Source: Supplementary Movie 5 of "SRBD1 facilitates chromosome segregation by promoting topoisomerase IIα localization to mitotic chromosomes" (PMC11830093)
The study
The authors ask what SRBD1, a little-studied DNA- and histone-binding protein, does in cell division. In HCT116 human colon carcinoma cells they tag SRBD1 with a degron, so that adding the auxin analogue 5-Ph-IAA destroys it quickly, and film the cells live.

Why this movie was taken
It is the control for spindle imaging. The cells are called control cells, probably the parental HCT116 line without the SRBD1 degron (not stated outright), so SRBD1 should remain present. Growing, unsynchronised cells were given 1 µM 5-Ph-IAA for 1 h, then filmed; only cells entering mitosis within the next hour were analysed. Red is H2B-mCherry (histone, marks chromosomes); green is tubulin-GFP (microtubules). Single panel, spinning-disk confocal, 60x oil objective, 37 °C; 12-16 planes 1 µm apart every 3-4 min. How planes were combined is not stated. No clock or scale bar is visible in the frames supplied; some file frames are repeats.

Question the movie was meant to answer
How do the microtubules and chromosomes of a control cell behave over time as it goes through mitosis?

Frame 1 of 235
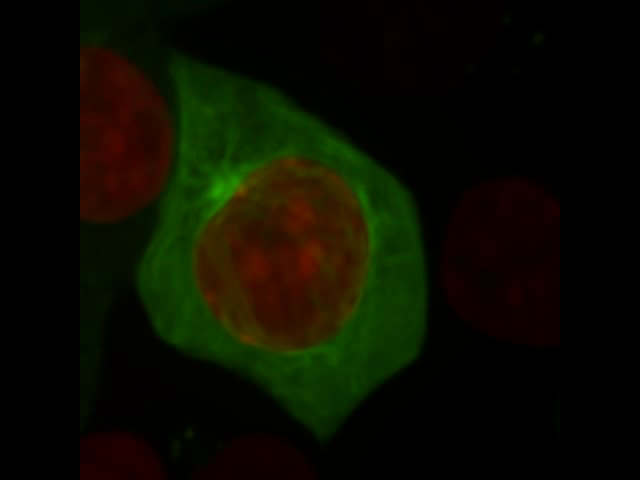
This human colon carcinoma cell is still in interphase, probably G2, since only cells about to enter mitosis were analysed. H2B-mCherry, built into nucleosomes, spreads through a large, smooth-edged nucleus with a few denser patches, probably heterochromatin around nucleoli, so the chromosomes are not yet visibly condensed. Tubulin-GFP fills the cytoplasm and is weaker over the nucleus, which suggests that the nuclear envelope still keeps tubulin out; the faint streaks there are probably microtubules passing above or below. Microtubules radiate from one bright focus against the nucleus, most likely the centrosome, whose duplicated copies would not yet have separated visibly. The cell remains spread, with pointed corners, rather than rounded for division. Neighbouring nuclei carry H2B with little tubulin signal, so reporter expression varies between cells.

In mitosis generally, CDK1 activity drives condensin-dependent chromosome compaction and envelope breakdown, separated centrosomes help build a bipolar spindle, and kinetochores attach chromosomes to its microtubules. Once all are attached, the checkpoint lets separase cut cohesin and the sister chromatids part. The auxin analogue should leave SRBD1 intact here, so this cell sets the normal baseline for spindle and chromosome behaviour against which SRBD1 loss can be judged.

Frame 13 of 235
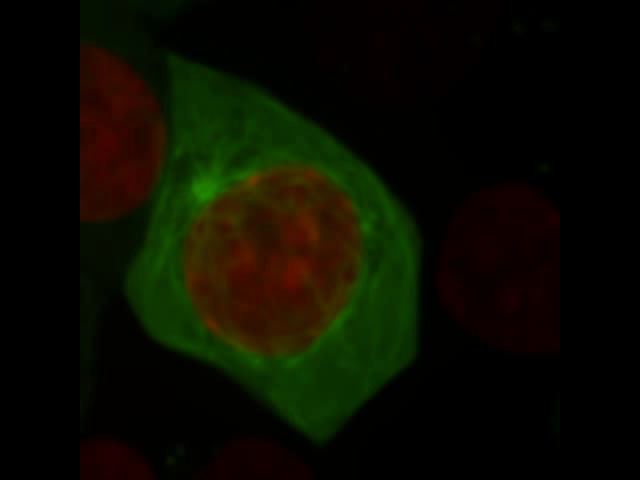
The cell is still in interphase or just nearing prophase: its nuclear boundary is intact, H2B-mCherry shows no separate chromosomes, and the cell has not rounded up. The microtubule array, however, is rearranging. The main focus has changed from an irregular patch pressed against the nucleus to a rounder one sitting slightly off it, still sending out short rays. The filaments crossing the nucleus have also changed position, as expected if single microtubules keep growing and shrinking while the centrosome stays put as organiser.

A small, weaker tubulin spot now sits at the nuclear edge roughly opposite the main focus. It could be the second centrosome, in which case the pair had already separated, or just a bundle seen end-on; an aster growing there would decide it. The microtubule mesh over the nucleus leaves small tubulin-poor holes near the rim, but the H2B beneath them is as even as before and the same dense patches persist, so condensation has not visibly begun.

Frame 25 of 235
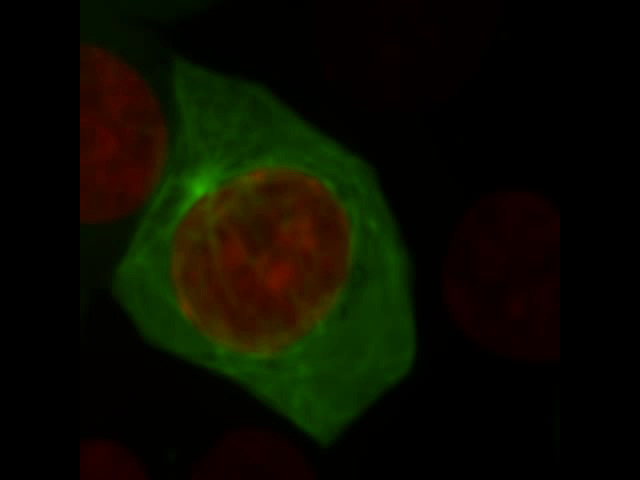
The cell is still preparing for mitosis: its nuclear boundary remains smooth, no chromosomes are resolved, and the cell stays spread and angular, though one side has drawn in and a corner has blunted. That is ordinary edge remodelling so far, not mitotic rounding.

The centrosomal array keeps turning over. The main focus is again pressed against the nucleus, which has shifted slightly toward that side, and microtubules now fan from it across the nuclear surface. Dynein at the nuclear envelope can hold centrosomes close in G2 and prophase, but a passive nuclear shift would look the same. There is no clear sign of the focus splitting in two.

The weaker opposite spot disappeared, and a small one now lies out in the cytoplasm without an aster, which weakens the second-centrosome reading, though focus could hide one. H2B-mCherry keeps the same dense patches and an unchanged texture, so condensation still has not visibly begun.

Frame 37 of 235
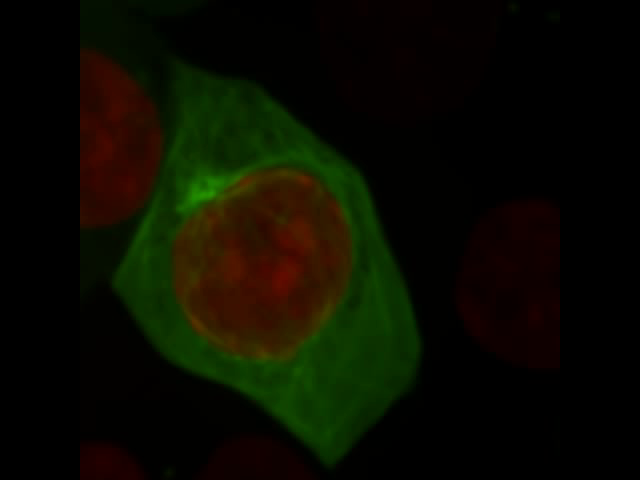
The cell is still in G2 or nearing prophase, but its centrosomal region is reorganising. The compact tubulin focus broadened first, then became a brighter, irregular band stretched along the nuclear edge. This could be the duplicated centrosomes starting to move apart; in other cells, Nek2 loosens their linker and the motor Eg5 pushes them apart. No two separate asters are resolved yet, so denser microtubules around one centrosome, or a bundle coming into focus, would also fit.

The nucleus has flattened beside this band, where it was convex before. Microtubules and dynein probably press or pull on the envelope there, as happens when centrosomes are tethered to it before breakdown. The envelope still keeps most tubulin out, and the filaments crossing the nucleus are now fainter, through turnover or a shift in focus.

H2B-mCherry still shows the same dense patches and no separate chromosomes. The cell has lengthened slightly at its far corner, so it remains spread and mitotic rounding has not begun.

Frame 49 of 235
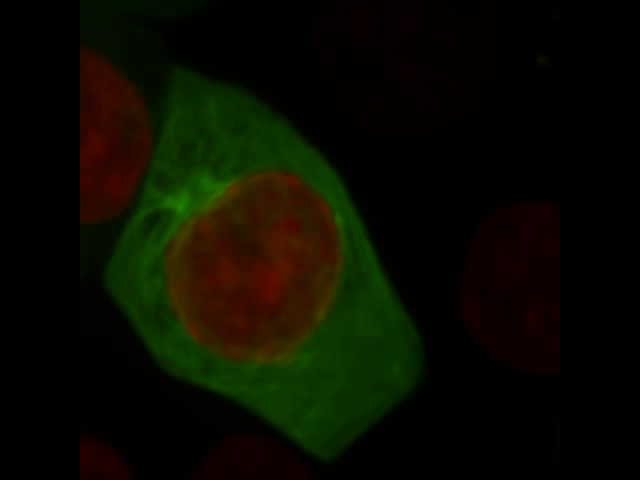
The cell is still in late interphase, and its centrosomal microtubules are spreading out rather than forming two clear asters. The band along the nucleus first dimmed and stretched, then resolved into a brighter patch nearer the cell edge joined to a second, more diffuse patch against the nucleus. Separating centrosomes could produce this pair, but each would need its own aster, so a single centrosome with bundled microtubules remains possible.

Beside the outer patch, curved microtubule bundles now enclose a tubulin-poor pocket, and smaller dark gaps dot the cytoplasm nearby. These are probably vesicles or other organelles that exclude tubulin, which cluster around the centrosome in many cells because dynein carries them there.

The nucleus keeps its flattened side and still excludes most tubulin, so the envelope is intact. H2B patches have shifted slightly, with one compact spot standing out, but no chromosomes are resolved. The far corner has drawn in and blunted, reversing its earlier lengthening; the cell otherwise remains spread.

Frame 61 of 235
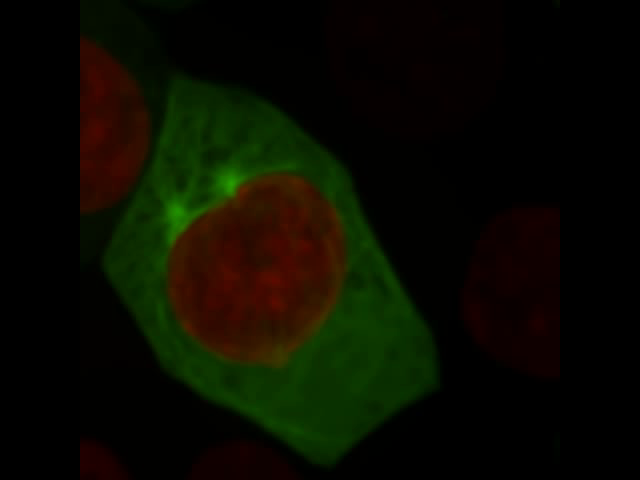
The cell has separated its duplicated centrosomes, the first convincing step of spindle preparation and consistent with late G2 or early prophase. The tubulin band first resolved into two compact foci, which then moved further apart along the nuclear edge, each now with its own radiating microtubules. Two asters settle the question left open earlier: the band was most likely the pair beginning to split. Eg5 probably slides antiparallel microtubules between them, while dynein on the envelope keeps both close to the nucleus.

The nucleus yields to this machinery: a groove formed between the foci, crossed by short tubulin streaks, then became a sharper notch beside one aster. Microtubules probably push or pull on the envelope there. A long bundle along the opposite cell side appeared and then faded, through turnover or a focus shift.

Chromatin looks slightly more finely mottled, but no chromosomes are resolved. The envelope still excludes most tubulin, and the cell remains angular and spread.

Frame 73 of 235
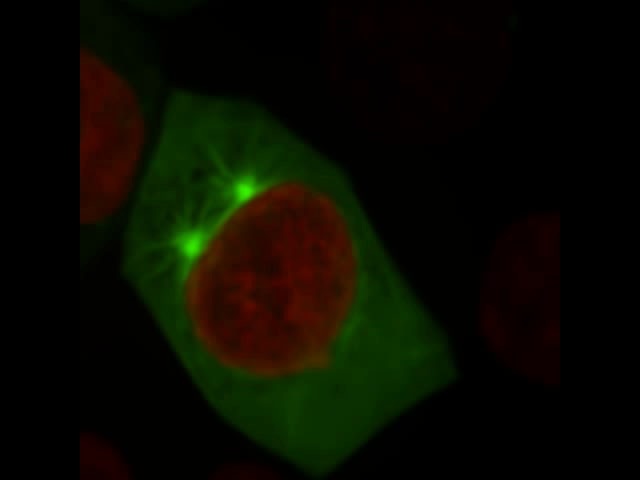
The cell has entered prophase: its centrosomes are maturing while the chromatin begins to condense. Both tubulin foci became rounder and much brighter in successive steps, with short, straight microtubules radiating from each. Meanwhile the fine filaments elsewhere in the cytoplasm gave way to a smoother tubulin haze. In other cells, PLK1 and Aurora A enlarge the pericentriolar material and recruit γ-tubulin, which boosts nucleation, while mitotic kinases make long interphase microtubules less stable; the same shift is probably under way here.

The centrosomes moved further apart early in the interval, then held their spacing. Microtubules run between them along the nuclear edge, where Eg5 could be pushing. The notch smoothed out, so the envelope deformation was transient.

H2B-mCherry now forms coarser clumps and short thread-like pieces separated by darker gaps, better evidence for condensation than the earlier mottling, probably driven by condensin II inside the nucleus. Tubulin is still largely excluded, so the envelope has not broken down, and the angular cell has not rounded up.

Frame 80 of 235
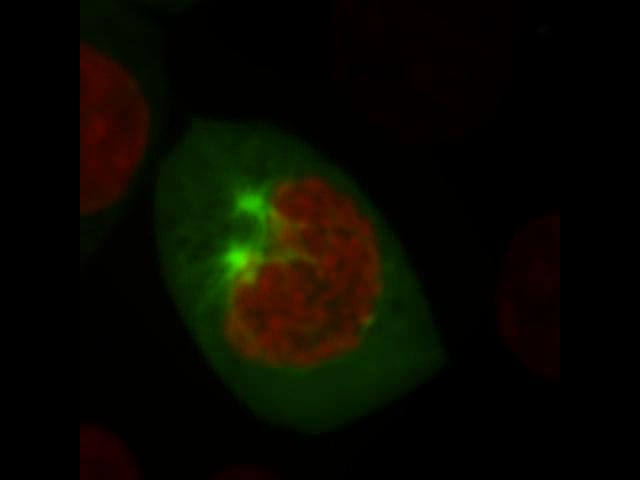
The cell is now in late prophase, with microtubules deforming the nucleus and its envelope probably starting to leak. A small notch first returned beside one centrosome, so the deformation I called transient was recurring. It then deepened into a broad infolding facing both asters, with tubulin bundles running along and into it. Dynein on the envelope probably pulls membrane toward the centrosomes while microtubules push inward; in other cells such forces help tear the envelope (PMC5974750). In the second step, tubulin in the darkest spaces among the chromatin rose from about a fifth to half of the cytoplasmic level. That suggests an opening barrier, although the nuclear outline is still sharp and cytoplasm above or below the nucleus of a rounding cell could add haze.

H2B-mCherry now resolves coarse, winding threads throughout the nucleus, so condensation has clearly advanced. The cell has begun mitotic rounding: two corners have smoothed into curves and the margins have drawn in, although one far corner still points outward.

The centrosomes have come back together by about a quarter of their spacing over the two steps, reversing their earlier separation. Forces opposing Eg5, or the infolding of the surface that carries them, could draw them in; a tilt of their axis as the cell rounds could also shorten the distance.

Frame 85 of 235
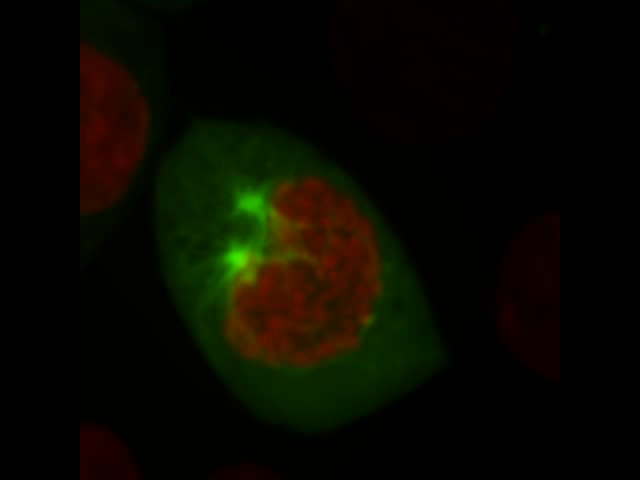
The cell shows no visible change and remains in late prophase: both asters, the infolded nucleus and the winding H2B-mCherry threads are all where they were. Even the single microtubule rays around the centrosomes are the same, although such microtubules normally grow and shrink within seconds to a few minutes. These frames therefore most likely repeat one recorded time point, so the stillness should not be read as a pause in mitosis or as unusually stable microtubules.

The question of envelope breakdown also stays open. Tubulin among the chromosomes is at about half the cytoplasmic level, well above that earlier in prophase but not equalised, and the bundles still follow the infolding. The envelope is probably starting to leak, though an intact one seen through a thicker, rounding cell could look similar.

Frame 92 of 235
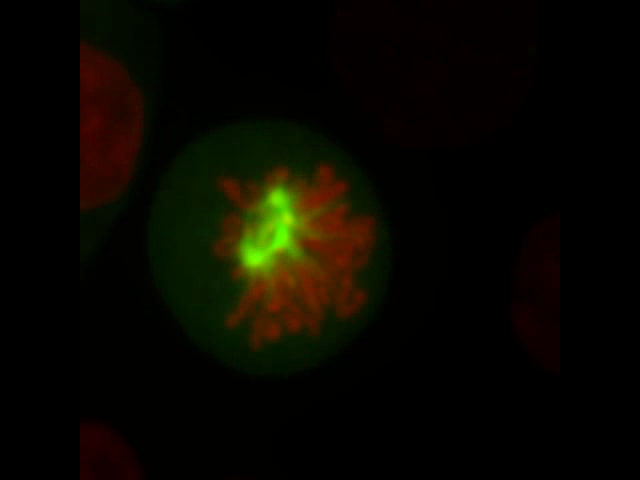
The nuclear envelope has broken down and the cell has entered prometaphase, its microtubules now capturing chromosomes. In the first step the smooth nuclear outline gave way to separate H2B-mCherry rods, with tubulin fibres running among them, which settles the envelope question. The change took one jump between recorded time points, probably a few minutes, as did the loss of the last pointed corner; the cell is now almost round.

In the next step the asters and the thick bundles joining them moved from beside the chromosomes to their middle. Chromosomes now surround this short spindle, a few even on its formerly empty side. Many point radially, as expected if dynein and microtubules pull kinetochores inward while chromokinesins push arms outward; kinetochores are unlabelled, so this is inferred.

The poles remain close together, so the spindle is bipolar but not yet elongated, and no metaphase plate exists. Cytoplasmic tubulin dimmed as the spindle brightened, probably through recruitment into it and mixing into the former nuclear space.

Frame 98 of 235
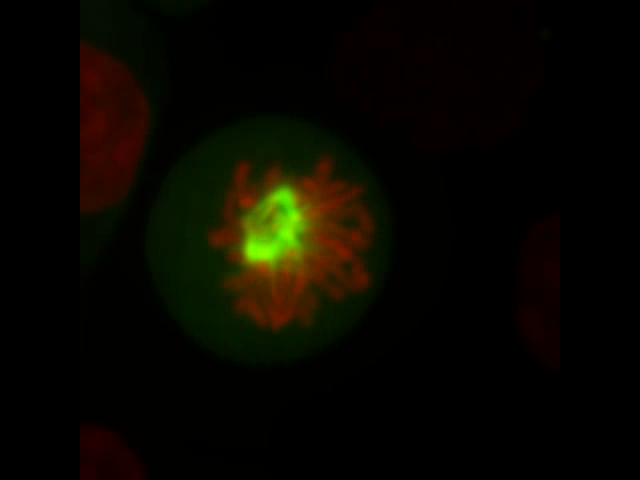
The cell remains in prometaphase, and its spindle is gathering the chromosomes into a tighter, more even rosette. All the change comes in one recorded step, probably 3–4 minutes. The chromosomes farthest from the spindle have moved inward, while those on the formerly sparse side have reoriented into more clearly radial rods. Dynein and kinetochore microtubules probably draw centromeres toward the spindle as chromokinesins hold the arms outward; in other human cells, such a ring around the young spindle helps kinetochores attach quickly.

Microtubules have thickened into a nearly closed, bright loop around a tubulin-poor core that contains some H2B signal, and fine fibres still run out among the chromosomes. New nucleation and bundling, for example through augmin and the chromosome-driven Ran pathway, could build this mass.

The two poles stay about as far apart as before. The spindle has either not yet elongated, or its axis is tilted, which would shorten it in view and could also give the hollow look. No metaphase plate has formed.

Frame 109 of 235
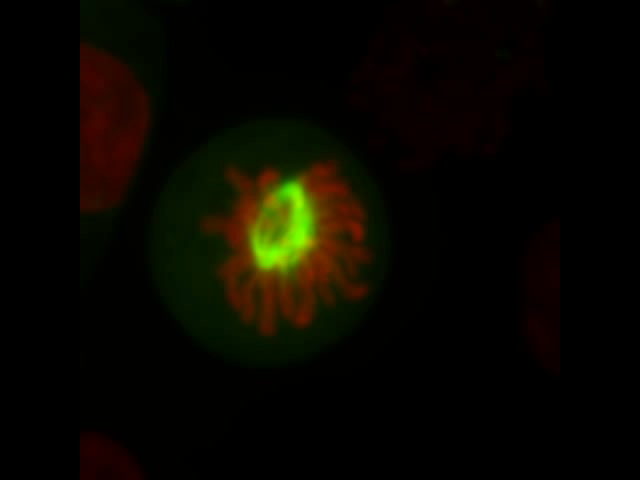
The cell is still in prometaphase, ordering its chromosomes around a more regular spindle. In a single recorded step, the rosette became more distinctly radial: the jumbled cluster beside one pole opened into separate rods, with inner ends at the spindle rim and arms pointing outward. Kinetochore microtubules and dynein probably hold the centromeres at the rim while chromokinesins push the arms out, exposing centromeres to microtubules from both poles.

The lumpy tubulin loop evened into a smooth oval, its far ends somewhat further apart. If these ends are still the poles, Eg5 sliding may have begun to lengthen the spindle, though a small change in its tilt would look the same. Fine bundles and some H2B remain in its core, while fibres out among the arms are less distinct, perhaps because stray microtubules were captured or lost.

No plate has formed. A faint neighbouring nucleus has become ragged and mottled, so it may also be entering mitosis.

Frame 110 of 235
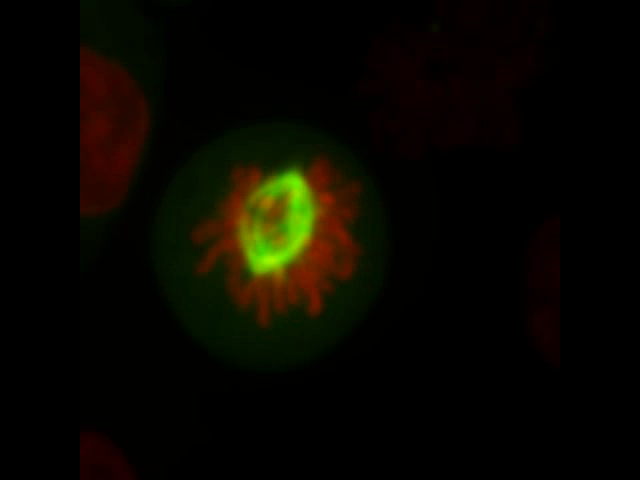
The prometaphase cell is sharpening its spindle into two defined poles while its chromosomes reorganise around it. In one recorded step, the smooth tubulin oval became a larger lens with tapered ends, and curved bundles now run from end to end along both sides. Dynein and NuMA probably focus microtubule minus ends at these poles, while Eg5 slides antiparallel microtubules to push them apart. The spindle widened as well as lengthened, which favours real growth over a change in tilt alone, though tilt may still contribute.

The chromosomes no longer form such a neat rosette: on one flank the long arms have drawn closer to the spindle and overlap, while on the sparse side two rods now project outward. H2B spots are clearer in the spindle core, so some chromosomes probably lie inside it or just above or below. No plate has formed.

The faint neighbour's H2B outline is now lobed, supporting the idea that it too is in mitosis.

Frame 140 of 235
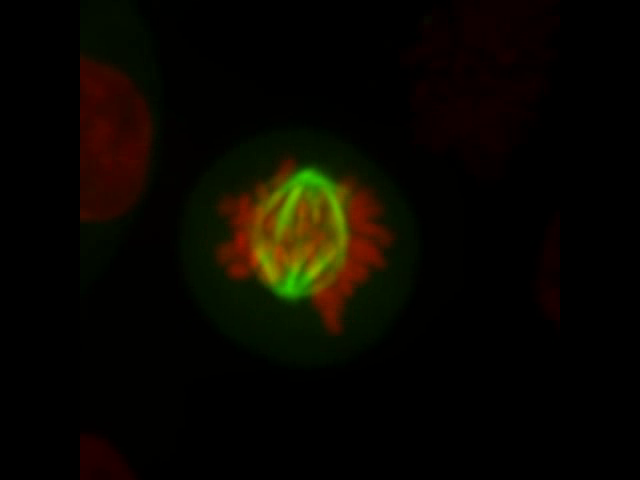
The cell is now in late prometaphase: its spindle has reached a working length and its chromosomes are gathering toward the equator. The poles moved apart quickly over the first two recorded steps, supporting the earlier growth reading, then came slightly closer and held their spacing. Eg5 probably drove the elongation, with the inward pull of newly bioriented kinetochores later opposing it, although a change in tilt could also explain the small shortening.

The dense tubulin shell meanwhile resolved into separate bundles converging on each pole, many ending near H2B-mCherry rods inside the spindle. These are probably kinetochore fibres, stabilised as end-on attachments replaced earlier lateral contacts.

Chromosomes that fanned out past the poles mostly moved away, leaving arms on both flanks of the mid-spindle; CENP-E and chromokinesins probably contribute to this congression. A cluster still trails beside one pole and a smaller one near the other, so alignment is incomplete, and no compact metaphase plate or sister separation is visible.

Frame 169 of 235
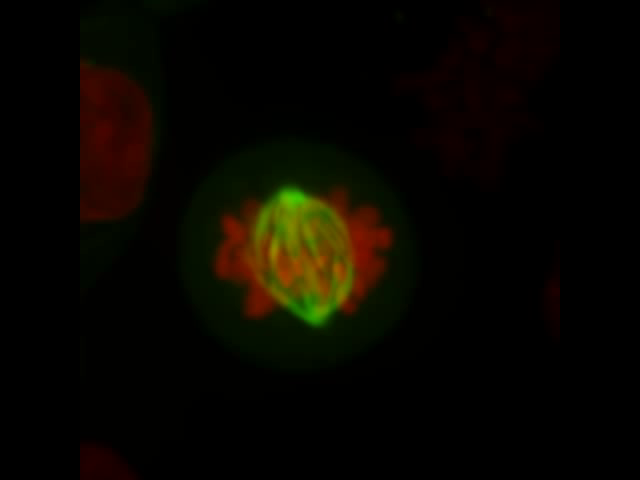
The prometaphase cell is clearing chromosomes from the spindle poles and drawing them toward the equator, while its spindle turns and centres. The H2B-mCherry cluster trailing beside one pole shortened first, then merged into the flanking mass, and few arms now reach either pole. CENP-E and end-on kinetochore pulling probably drive this congression. The chromosomes still form a broad belt, with some scattered inside the spindle or over it, so there is no tight plate and no sister separation.

The spindle swung roughly 20–25° over a few recorded steps and moved from off-centre to near the cell's middle, probably as cortical dynein pulled on astral microtubules too faint to see. Its few thick bundles gave way to many finer ones converging on sharper poles, which fits more attached kinetochores, though rotation would also change which fibres are in view. The spindle lengthened only slightly. Unaligned chromosomes probably keep the checkpoint active. The neighbour's H2B now resolves into rods, strengthening the case that it is mitotic too.

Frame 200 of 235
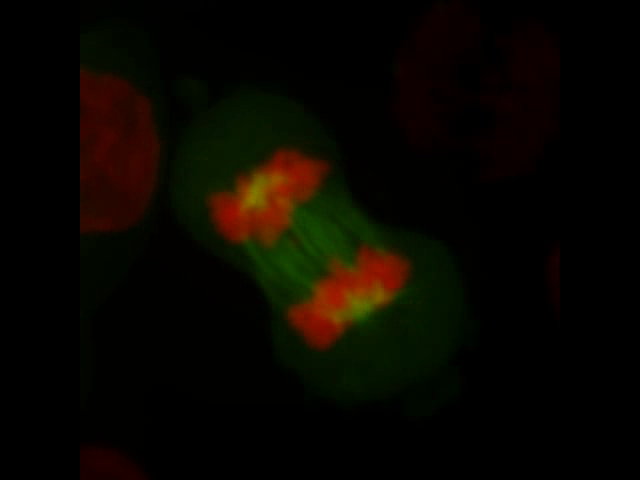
The cell has satisfied its checkpoint, separated its sister chromatids and begun cytokinesis. The chromosomes first drew into their narrowest belt, the nearest they came to a metaphase plate. In the next step, their thick rods gave way to a finer texture that spread along the spindle again as the poles moved apart, so sisters were probably starting to part. One step later, two H2B-mCherry sets stood clear with arms trailing toward the equator, as expected if separase has cut cohesin and kinetochores lead.

The poles moved about 30% further apart, nearly all in those two steps, then held while the chromosomes continued poleward. Spindle elongation, driven in other human cells by Eg5 and KIF4A (PMC8098747), thus gave roughly a third of each set's travel and shortening kinetochore fibres (anaphase A) the rest, although tilt could change these shares. The spindle axis also swung by roughly 30°.

As polar tubulin dimmed, microtubule bundles filled the gap between the sets, probably the PRC1-organised midzone. The cell then lengthened, and its equator drew in about equally on both sides, probably through RhoA-driven actomyosin. Small blebs at the cell ends suggest pressure release there. The arms retracted into compact masses; no persistent chromatin bridge is evident, so this control's sisters appear to separate cleanly at this resolution. The faint neighbour's chromatin is also parting into two groups, so it was mitotic too.

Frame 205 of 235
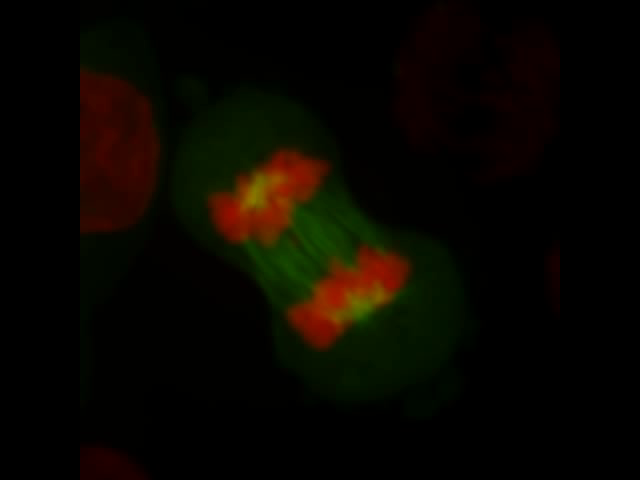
The cell shows no visible change and remains in late anaphase with an early cleavage furrow. The two chromosome sets, the furrow and even individual midzone bundles are all exactly as before. Over a real 3-4 minutes a furrow would normally keep closing, so these frames most likely repeat one recorded time point. The stillness is not evidence of stalled cytokinesis or unusually stable microtubules.

The held view does qualify my earlier remark about clean separation. A faint, short H2B-mCherry streak lies in a tubulin-poor lane between midzone bundles, just equatorward of one chromosome set. It could be the tip of a trailing arm, out-of-focus chromatin or a thin thread, and it does not visibly span the gap. Because these frames probably share one time point, they cannot show whether it persists; the next recorded step should show whether it is drawn into the chromatin mass.

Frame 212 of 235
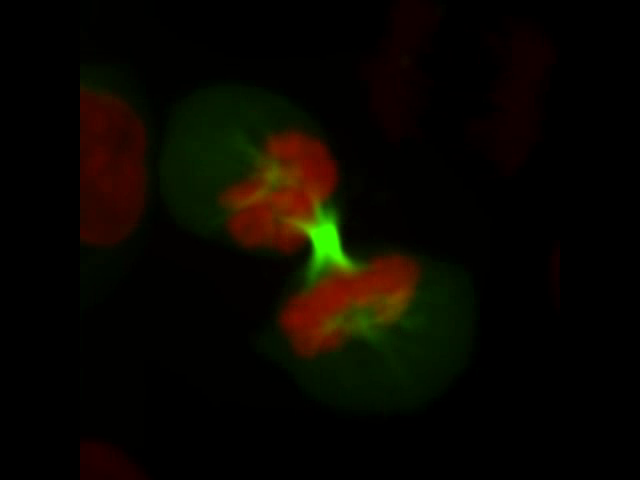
The cell has passed into telophase, and its furrow is squeezing the midzone into an intercellular bridge. In the first recorded step the equator closed sharply and the parallel tubulin bundles were gathered into a few brighter ones. In the second, they merged into one short, intense bundle that splays toward both chromosome masses. An actomyosin ring probably drives the closure, while PRC1, KIF4A and centralspindlin hold the overlapping microtubules together. Packing explains much of the brightening, though new assembly may add to it. The bridge still looks continuous, so abscission is not shown.

The chromosome sets moved little further apart. Their H2B-mCherry became smoother, rounder and dimmer, suggesting early decondensation and nuclear reassembly. Microtubules now radiate from both poles into the daughters' cytoplasm, probably restarting interphase arrays as CDK1 activity falls, and the blebs have largely subsided.

The H2B streak is no longer visible, favouring a retracted arm, although the bright bundle could hide a thin thread. The faint neighbour's two chromatin groups have drawn clear of each other as parallel bands, so it is progressing through its own anaphase.

